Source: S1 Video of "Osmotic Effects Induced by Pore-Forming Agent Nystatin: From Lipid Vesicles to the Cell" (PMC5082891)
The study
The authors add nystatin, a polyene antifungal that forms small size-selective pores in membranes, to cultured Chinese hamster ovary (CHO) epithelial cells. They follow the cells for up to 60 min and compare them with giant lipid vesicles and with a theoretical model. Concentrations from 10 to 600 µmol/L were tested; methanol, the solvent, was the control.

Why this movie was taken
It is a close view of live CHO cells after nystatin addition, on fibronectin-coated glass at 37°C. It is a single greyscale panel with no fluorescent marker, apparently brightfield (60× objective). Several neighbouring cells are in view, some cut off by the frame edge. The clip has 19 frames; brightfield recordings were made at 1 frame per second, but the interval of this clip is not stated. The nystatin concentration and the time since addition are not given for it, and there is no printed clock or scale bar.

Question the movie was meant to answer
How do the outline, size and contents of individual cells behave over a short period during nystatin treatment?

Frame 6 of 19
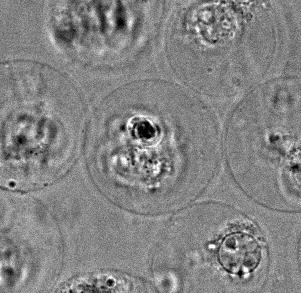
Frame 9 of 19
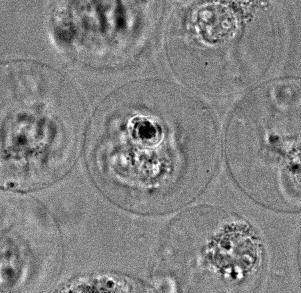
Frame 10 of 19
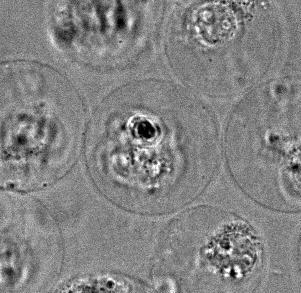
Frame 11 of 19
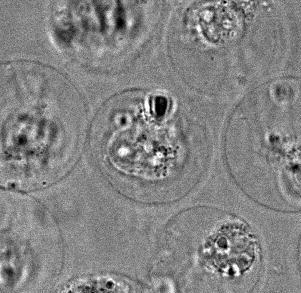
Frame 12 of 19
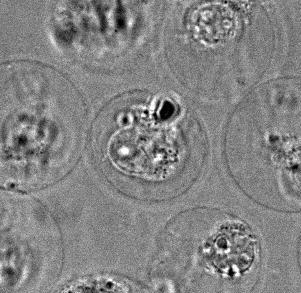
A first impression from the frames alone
Both burst cells stop shrinking at a similar fractional size, by different time courses. Seen: each cell loses roughly a sixth of its diameter and then holds. The lower right cell takes about four to five frames; the central cell loses most of it in one step and finishes in about two. If near spherical, each loses roughly two fifths of its volume. Established: a bare lipid vesicle ruptures at a few percent area strain and usually loses little volume per burst. Inference: the cells stop far beyond simple relaxation of elastic bilayer strain, so a membrane reserve, a residual cortex or the packed contents may set a common stopping size, while hole size sets the rate. Two cells are too few to establish a rule, and the lower right outline is incomplete.

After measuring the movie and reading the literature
Two bursting cells shrink by similar fractions
In this movie two of two nystatin-swollen cells that burst lose about a sixth of their width within seconds and then nearly hold, but a cell-free lipid vesicle pictured in the same paper shrinks by about the same fraction, and two cells are too few to show a common stopping size.

Whether nystatin-swollen cells share a common stopping size cannot be decided here: that needs many bursts, fast 3D volumes and actin or osmolyte tests, none available. The one indirect test, a lipid vesicle in the paper, goes against the reader's explanation.

Nystatin lets salts into a cell but keeps its large molecules in, so water follows and the cell swells into a near-spherical "cell-vesicle" that can burst. Two cells burst in this clip, and both shrink. The central cell keeps a radius of 67.1 px for ten frames, falls to 59.5 in one frame and holds near 56.3 from frame 13. The lower right cell goes from 65.1 to 58.3 in one frame, to about 55 by frames 8-10, then creeps to 53.1. Three of three unburst neighbours stay within 0.3 px. Final diameters are 0.84 and 0.82 of the start; the bright fringe gives 0.865 and 0.84. If spherical, the cells lost roughly 35-46% of their volume.

The different time courses are weaker than stated. The first frame carries 71% and 57% of the loss. The lower right outline is too incomplete for reliable timing, and its frame 8-10 fit depends on the starting circle. Fig 2 suggests about 2 s per frame.

The reader argued that a bare vesicle loses little, so a membrane reserve, cortex or packed contents set the stop. But the pure-lipid vesicle of Fig 10c, one example read by eye, also shrinks to about 0.83. Such loss therefore does not require those structures. The paper finds no organised actin near the top of cell-vesicles. A role for them in cells remains untested.

The loss does exceed elastic recoil: the paper's model allows about 5% of volume, and the text read does not discuss the gap. Where the membrane goes is unknown; tubules, as in partial bursting of charged vesicles, are one untested option.

A common fraction is not established. Two cells would agree this closely by chance about one time in five under a broad spread. The volume ratios in Fig 3c give no sign that 40% losses are typical, though which of those cells burst is unknown. The only other movie cannot test it.

The paper already reports slow rupture to a smaller cell-vesicle, with this movie as its example, and the same group saw it again in hypotonic media. What remains new is the fraction in two cells, the second burst and the mismatch with the model.

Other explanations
1. Membrane reserve, residual cortex or packed contents set a common stop (first reader), about 7%. For: by eye, the central clump fills much of its final ring. Against: the sugar-filled vesicle in Fig 10c stops at a similar ratio; by eye the lower right clump fills less of its ring without a larger final ratio; little actin near the top. Not tested by perturbation.
2. Common fraction set by membrane and pore physics, about 10%. For: 0.84, 0.82 (2 cells) and about 0.83 (1 vesicle). Against: the paper's model predicts only about 5% volume loss (Fig 8a); nearly all V3/V2 values in Fig 3c exceed the 0.69-0.73 expected for a cell losing 40-45% between 50 and 60 min, though which of those cells burst is unknown; the fast-ruptured vesicle of Fig 10d and the S2 cell end elsewhere or cannot be measured.
3. Shape or focus change instead of volume loss, about 8%. For: contents come into focus at each burst; fringe choice matters. Against: at constant volume a narrower cell would have to be 40-50% taller; neighbours are steady. No 3D data exist for these bursts.
4. Drift, splice or scaling artefact, under 1%.
Chance: if final volume fractions were uniform between 0.5 and 1, two would agree within 0.05 about 19% of the time.

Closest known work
Nearest: PMC7750460 (opened by passages), same group, CHO cells in hypotonic media and distilled water: slow ruptures over a few seconds, in most cases leaving a smaller cell-vesicle; also states the 3% area and 5% volume elastic limit. Same event without nystatin; no final fraction in the passages read; its figures and video were not viewed.
PMC5082891 (source, opened): same events, qualitative.
PMC8188222 (opened by passages): "partial bursting" of charged lipid vesicles under electric pulses to a smaller vesicle with membrane turned into tubules. Same outcome, different trigger.
PMC4197780 (opened by passages): repeated swell-burst cycles of lipid vesicles, unlike the single large loss here.
PMC12464136 (opened by passages): nystatin vesicles, radii up to rupture, not after.
Kristanc et al. 2014 (source ref 29) was not read and may hold vesicle numbers.
Left as new: only the measured fraction in two cells, the second burst, and its mismatch with the model.

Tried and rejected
A first brute-force circle search locked onto wrong rings for the neighbours and the lower right cell; replaced by robust edge fitting with overlay. Single-frame fits of the lower right cell after frame 8 were discarded for averages. Bright-fringe fits raise both ratios by about 0.03. S2 was rejected as a third test because its remnant is fragmented and the fringe identity changes. Eight literature searches found no report of a fixed final fraction for slow cell bursts, within open PubMed Central titles and abstracts.

